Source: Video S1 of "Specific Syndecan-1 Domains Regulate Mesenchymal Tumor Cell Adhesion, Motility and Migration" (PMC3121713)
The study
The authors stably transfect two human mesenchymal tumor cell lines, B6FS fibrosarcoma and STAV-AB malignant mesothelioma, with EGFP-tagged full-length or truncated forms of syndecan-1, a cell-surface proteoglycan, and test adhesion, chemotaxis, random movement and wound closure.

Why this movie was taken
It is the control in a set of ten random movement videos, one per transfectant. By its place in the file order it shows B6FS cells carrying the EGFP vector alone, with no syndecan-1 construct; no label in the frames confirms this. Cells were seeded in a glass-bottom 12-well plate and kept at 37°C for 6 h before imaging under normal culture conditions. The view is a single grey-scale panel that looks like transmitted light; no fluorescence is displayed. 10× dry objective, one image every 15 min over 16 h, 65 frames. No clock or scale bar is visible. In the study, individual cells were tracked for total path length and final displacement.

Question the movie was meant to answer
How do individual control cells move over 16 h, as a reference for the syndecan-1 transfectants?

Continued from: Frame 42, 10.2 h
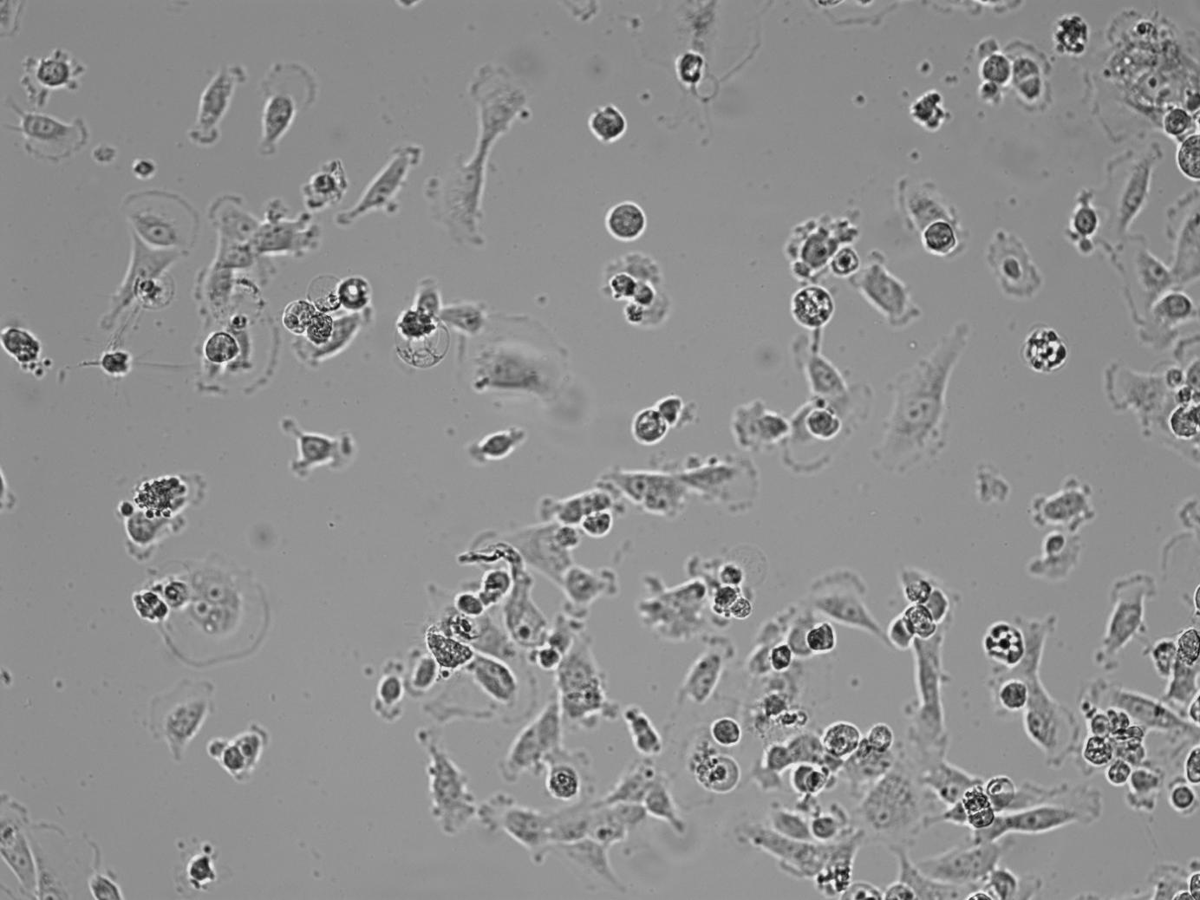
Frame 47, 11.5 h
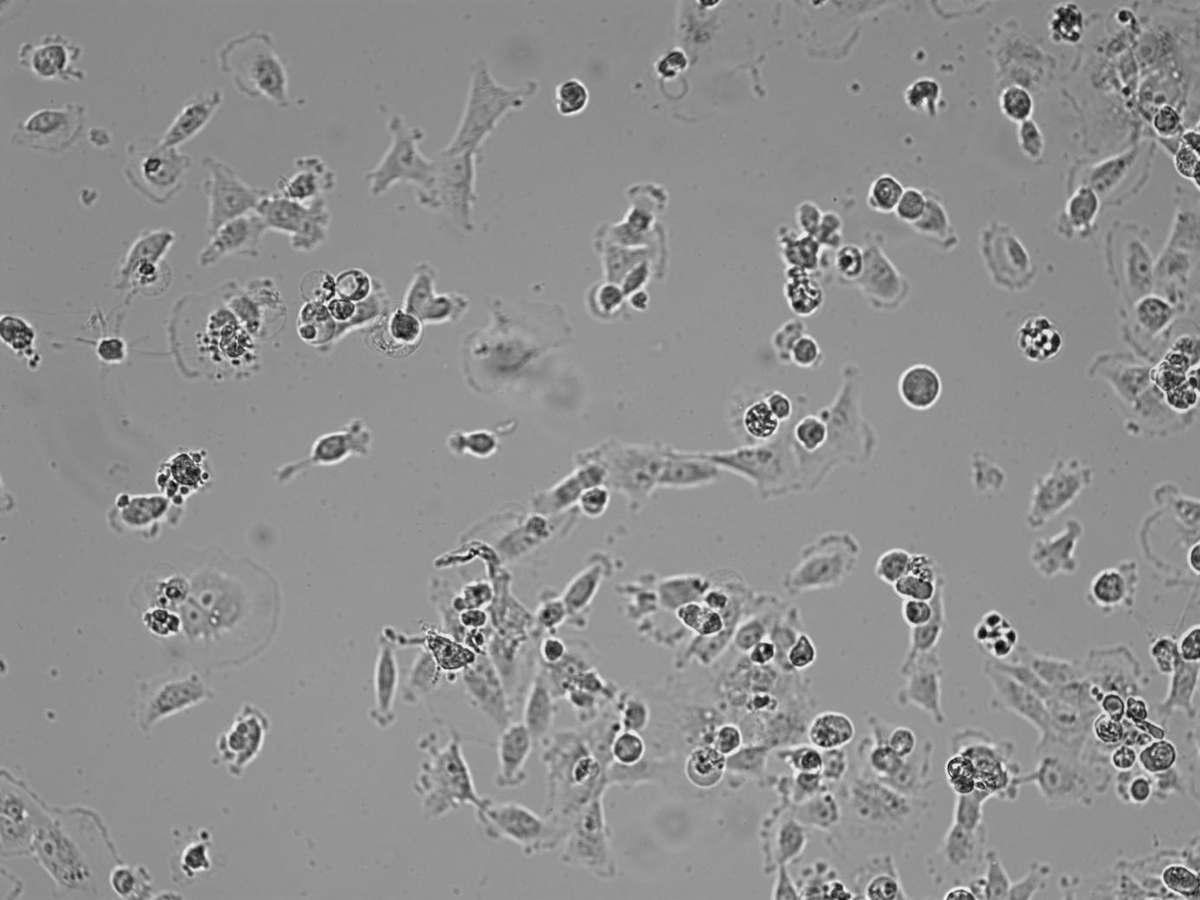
Mitosis again interrupts migration, and one suspected case is now strongly supported. The upper-middle sphere that had been a slender spindle stays single until 10.5 h, becomes two touching bodies by 10.8 h, and these roughen, then elongate and spread against their neighbours by 11.5 h. Rebuilding adhesions is therefore under way within about 45 minutes of cytokinesis.

A large flat cell right of centre now follows: still elongated at 10.5 h, it is nearly round by 10.8 h with one short point left, and carries a line across its middle at 11.0 h, probably the metaphase plate. It remains undivided at 11.5 h.

Elsewhere, traction rebuilds polarity. The triangular cell beside the lower-right column loses its tail by 10.5 h and then stands alone behind a broad lamella, while an isolated cell at left draws out a tail behind a rounded front. The central chain's outer cell stretches until it meets its right-hand neighbour.

At upper left, the round body lying on a flat cell breaks into a granular mass, probably apoptosis.

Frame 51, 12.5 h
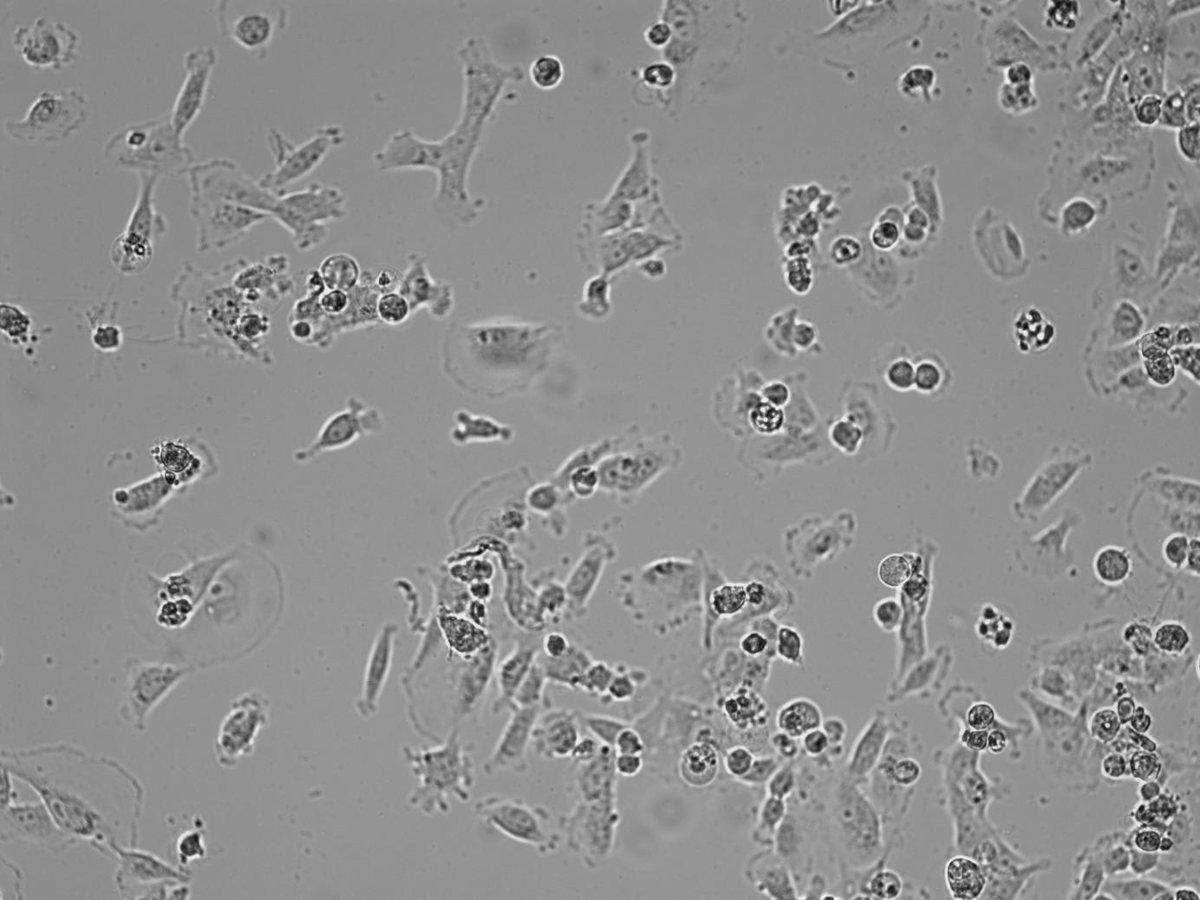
The large cell right of centre completes the division its midline predicted. It is still a single sphere at 12.0 h and two equal touching bodies by 12.2 h, roughly 1.5 h after rounding; a thin fringe around the pair at 12.5 h suggests the daughters are already respreading. The blebby cell farther right and lower loses its ragged edge and is a smooth sphere from 12.0 h, a new candidate for mitotic entry.

In the upper field, the daughters of the 4.5 h division are still joined end to end. A triangular neighbour abuts the lower one at 11.8 h, is linked to it by a thin neck at 12.2 h, and shares a broad, unbroken outline with it at 12.5 h. Cell fusion would look like this, but overlap cannot be excluded without a membrane marker.

Interphase cells still extend slowly and recoil fast. The central chain's link to its right-hand neighbour thins to a thread at 12.0 h and is gone by 12.2 h, so traction probably broke that contact. At lower right, a long spindle has apparently withdrawn into the flat group by 12.5 h.

A round body on the lower-right column turns pale and granular by 11.8 h without shrinking, probably because its membrane ruptured.

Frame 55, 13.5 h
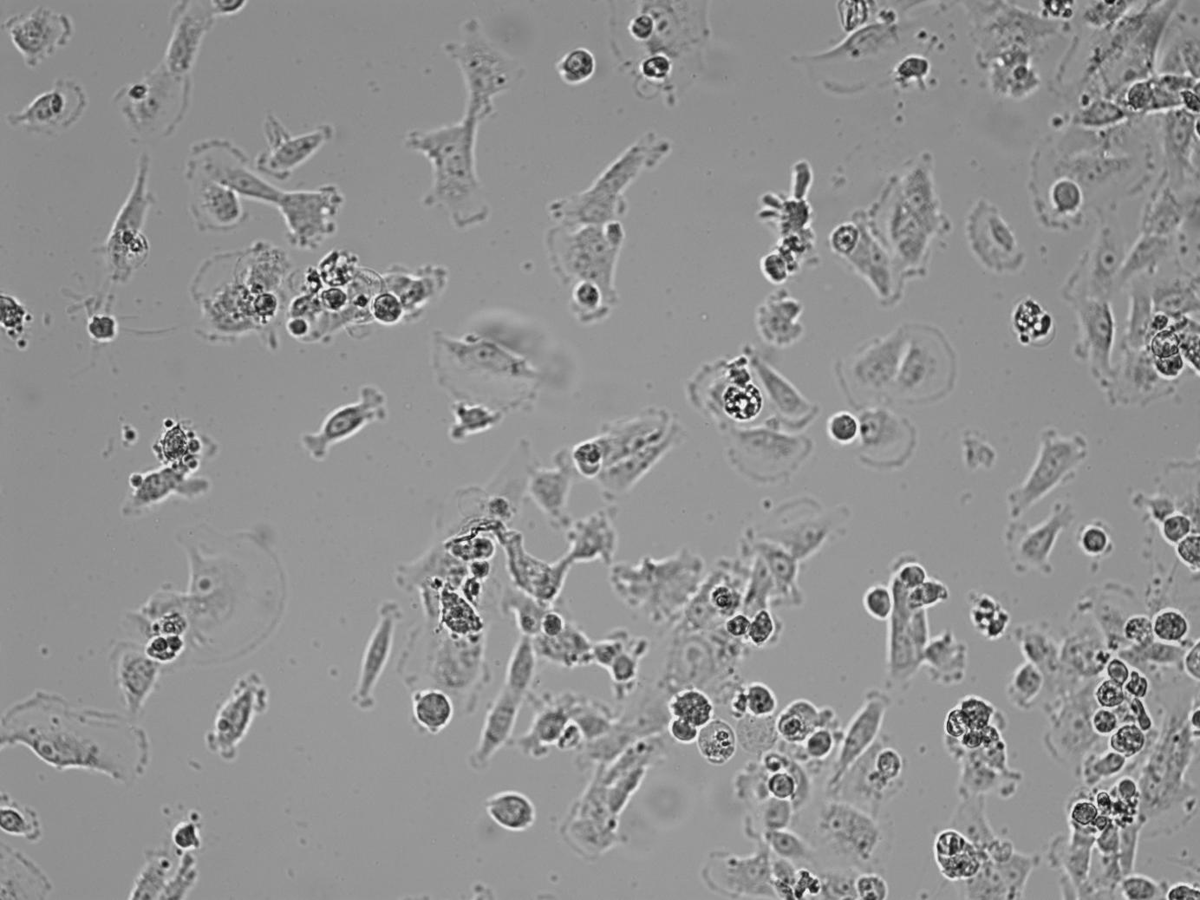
Both late mitotic cells now resume interphase behaviour, and division leads quickly to re-anchoring. Right of centre, the daughters flatten by 12.8 h and by 13.5 h are broad cells side by side, their lamellae facing away from the shared contact, as expected when actin protrudes at free edges. The candidate sphere farther right becomes two smaller bodies at 12.8 h; these separate over the next half hour, supporting its mitosis, though at least one daughter is still round.

In the upper field, the former triangular neighbour is now only an arm of the lower sister cell. The arm shortens by 13.5 h and its dark nucleoli gather with the others, which favours fusion, though overlap remains possible.

Two more cells may be entering mitosis below the central chain: the ragged star-shaped one narrows by 13.2 h and is a smooth sphere at 13.5 h, while an elongated neighbour shortens into a smooth oval.

At lower left, the large flat cell loses its link to the cell below and advances into the area its lamella covered, probably after rear release.

The pale sphere on the lower-right column crumples by 12.8 h and disappears, supporting membrane failure. In the left clump, the thin-walled sphere gives way to a granular mass by 13.5 h, probably another death.

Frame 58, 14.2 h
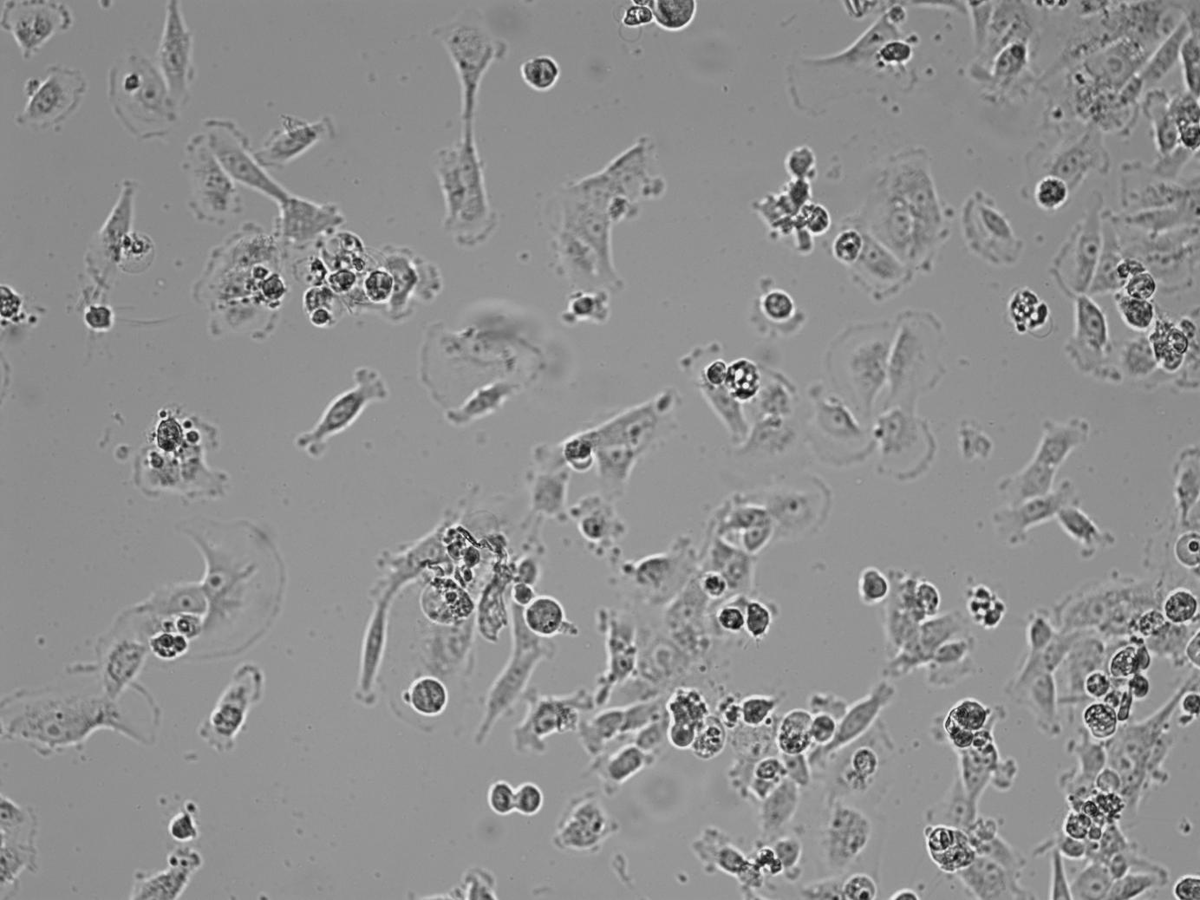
One suspected mitotic cell divides and another reaches metaphase. Below the central chain, the smooth oval becomes a sphere by 13.8 h and a dumbbell of two equal bodies joined by a narrow bridge at 14.2 h. This is cytokinesis, probably with the actomyosin ring nearly closed, about half an hour after full rounding. The former star-shaped cell stays round and shows a line across its middle at 14.0 and 14.2 h, probably its metaphase plate.

In the central chain, an elongated cell becomes a sphere between 13.8 and 14.0 h, leaving one short, ragged process that may be residual attachment, so it is a new mitotic candidate. The dark strand recoils and folds beside it, consistent with lost tension on dead material.

Elsewhere, two round cells at right flatten by 14.2 h, one probably the late-spreading daughter. In the upper field, the waist between the two sister cells born at 4.5 h thins into a long tether. They have stayed joined for almost ten hours, so both pull outward but their connection prevents separation; delayed abscission could explain this.

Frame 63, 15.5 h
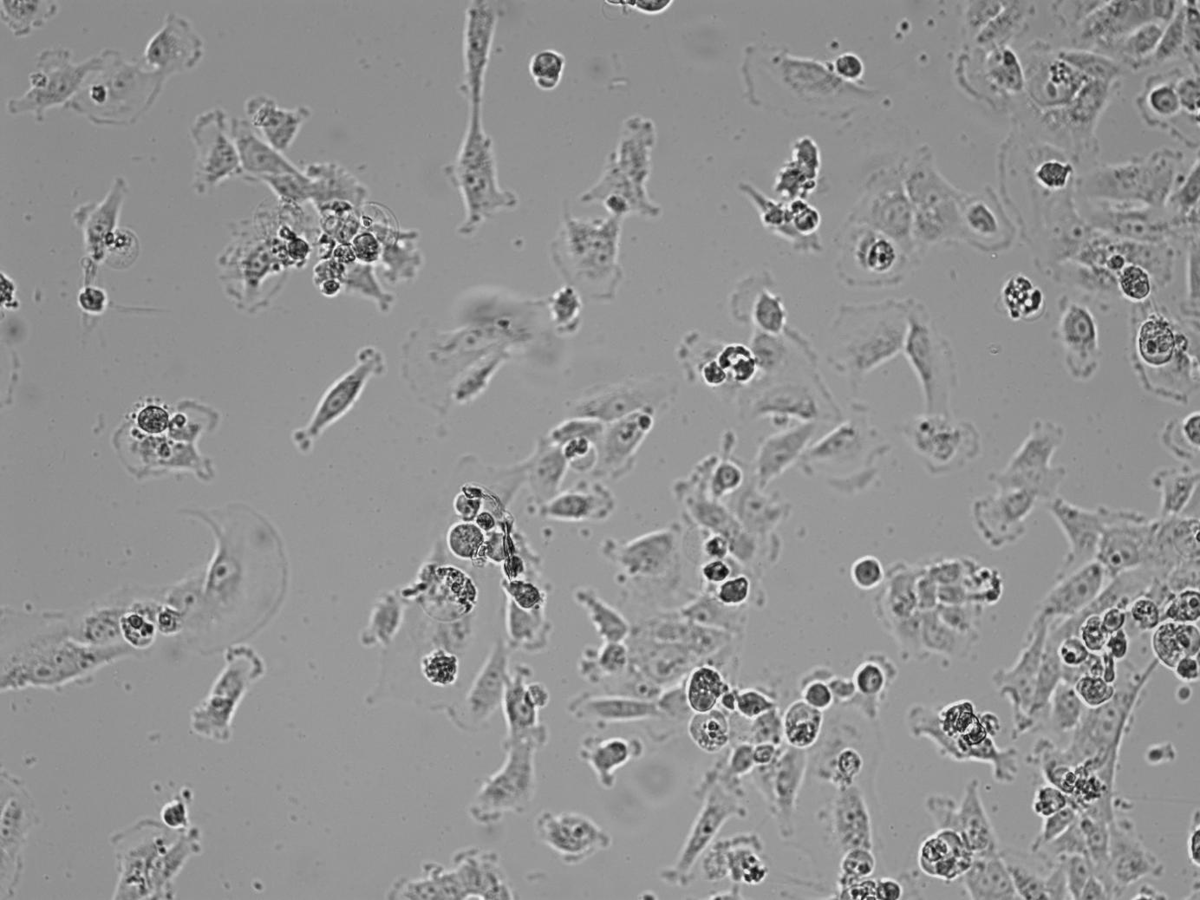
Mitosis does not always yield two separate daughters. The former star-shaped cell below the central chain keeps a sharp plate across its middle from 14.5 to 15.0 h, then becomes a berry-like cluster at 15.2 h. It probably failed in mitosis and may be dying. In other cells, prolonged drug-induced arrest can end in death or in exit without division (PMC3006339), but its 1.75 h as a sphere is only slightly longer than the slowest division seen here.

The neighbouring dumbbell cell respreads fast: its two bodies roughen at 14.5 h and share a thin lamella at 14.8 h, and a single flat cell occupies their place by 15.0 h, elongating by 15.5 h. No boundary is visible inside it, so the furrow may have regressed into one binucleate cell, or the daughters overlap. The central chain's sphere gives way to smaller bodies by 15.2 h and one dark lumpy body at 15.5 h, which is not a clear division.

Among interphase cells, the long spindle left of the chain releases its attachment and shortens into a small triangular cell. In the upper field the tether between sisters holds while the upper body moves outward. Right of centre, the sisters born at 12.2 h part at one end but stay joined at the other.

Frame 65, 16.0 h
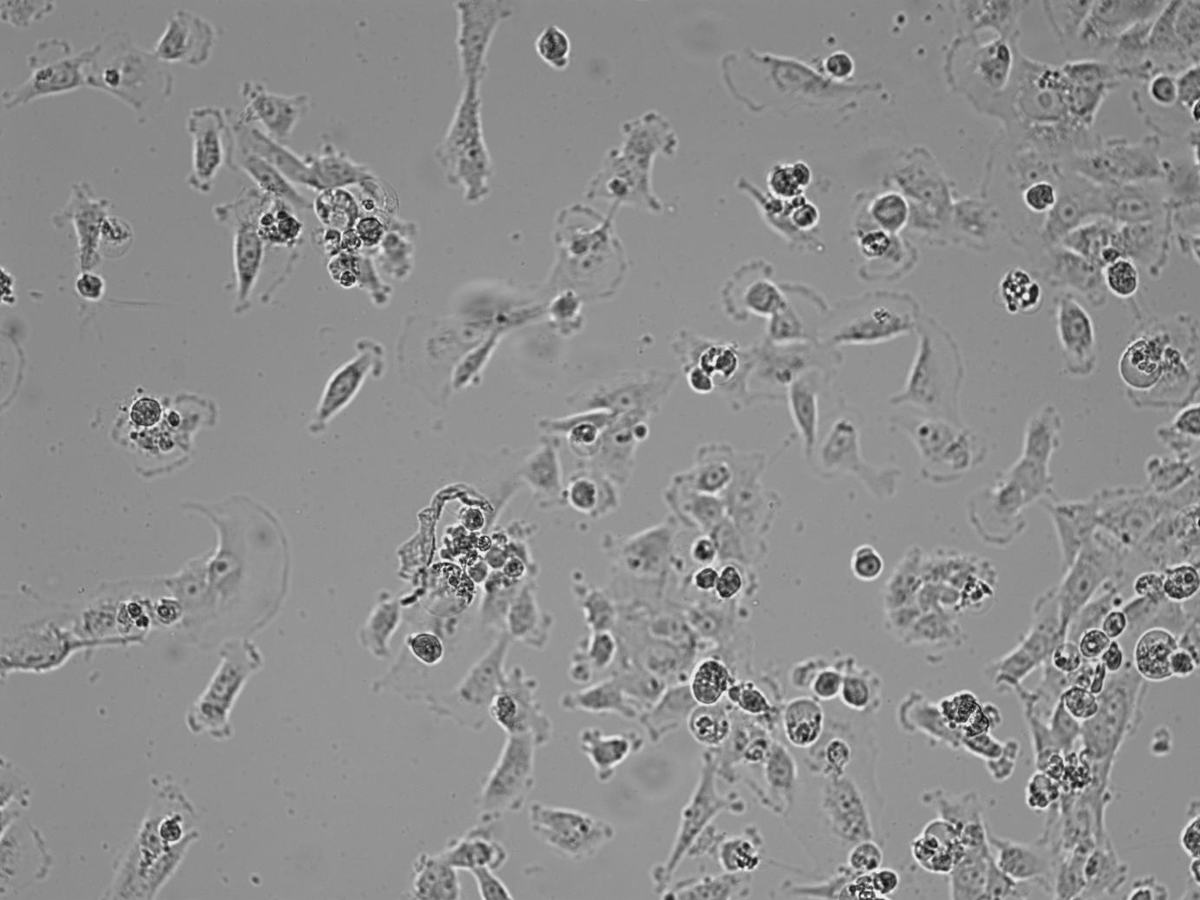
The cells end the movie still repolarizing faster than they travel. Below the central chain, a spindle recoils to a compact body by 15.8 h and re-extends by 16.0 h, while farther right a round cell flattens into a triangle and then rounds again. In the upper field the tether between the sisters born at 4.5 h thickens, so contraction now outweighs outward traction and they end the movie joined. Right of centre, the sisters born at 12.2 h lose their shared boundary and lie nearly apart at 16.0 h.

Two cells may be entering mitosis: an elongated cell above the chain rounds progressively, and farther right a sphere appears by 16.0 h where a flat cell lay. Recoil remains possible. The berry-like former star-shaped cell becomes a smaller, smoother body, which fits apoptotic compaction, bleb recovery or exit from mitosis without division.

As a baseline, these control cells polarize readily, but reversals, balanced traction, lasting links, division and death limit their net displacement. The isolated bipolar cell at left shows it: from 6.2 h its nucleus covered at least 4.5 round-cell diameters but ended only about 1.3 from where it began, once a steady shared drift of the field is removed.

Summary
These adherent mesenchymal cells, probably vector-only B6FS fibrosarcoma cells, move when actin-driven protrusion at one front outcompetes the others, adhesions hold, and actomyosin contraction releases the rear. Early on, attachment limits them: at 0.0 h most are round, some ringed by lamella. By 3.0 h more have spread or become spindle-shaped, but many recoil within one 15-min interval. From about 4 to 8 h, fronts, tapered tails and bipolar shapes become common. Most advances are shorter than a stretched cell, while balanced fronts and tethered rears hold others in place. Some round up and re-extend along a new axis.

Mitosis interrupts this cycle. The best-supported divisions are seen at 4.0, 4.5, 5.8, 9.2, 10.8, 12.2 and 12.8 h, and a furrow at 14.2 h. Where rounding was caught, cytokinesis came about 0.5 to 1.5 h later, and daughters soon respread. Some rounded cells never divide: two large spheres became granular after about 2 and 6 h, and one cell in metaphase became berry-like at 15.2 h. By 11.5 h, and more so by 16.0 h, many cells are flat and joined into chains or patches, though single cells still repolarize.

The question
The movie answers this partly. Individual cells move intermittently and without an obvious shared direction: they extend, stall, recoil and reorient, with occasional advances. The frames at 1.0, 6.0, 7.8 and 9.2 h show this best.

The whole field also drifts steadily, by about six round-cell diameters over 16 h. Static debris and a dead vacuolated sphere move with it, and a companion movie (Video S2) drifts by a similar amount in much the same direction, so the cause is instrumental. It can exceed true migration. One isolated bipolar cell followed from 6.2 to 16.0 h moved at least 4.5 diameters along its path but only about 1.3 net after correction, and about 2.7 net without it. Tracks therefore need drift correction, and a scale is still missing. Control identity is inferred, and no transfectants were tracked for comparison.

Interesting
First, division may couple cells as well as disperse them. Daughters at 6.0 and 13.5 h protrude away from their shared contact, yet the pair born at 4.5 h is still tethered at 16.0 h, and the pair born at 12.2 h parts only near the end. Migration traction can break such bridges in re-adhering fibroblasts (PMC5823655), but tension can also delay abscission in epithelial cells (PMC9730121). I am confident of the persistence, not of its cause. A midbody and membrane marker would test it.

Second, rear release and recoil may set the travel rate more than protrusion does. Stretched cells stay tethered for hours (4.0 to 6.0 h), and collapse often takes a single interval. I am moderately sure, since rounding for mitosis can mimic recoil. Paxillin imaging and traction microscopy, with graded myosin inhibition and faster sampling, would separate these.

Third, cell boundaries may be lost. A neighbour merges its outline with one tethered sister between 12.2 and 13.5 h, and the 14.2 h dumbbell becomes one flat cell by 15.0 h. Fusion, furrow regression or simple overlap could explain these, as overlap or engulfment could explain round bodies lying within spread cells at 7.0 and 16.0 h. Confidence is low. Confocal stacks with membrane and nuclear markers would tell.

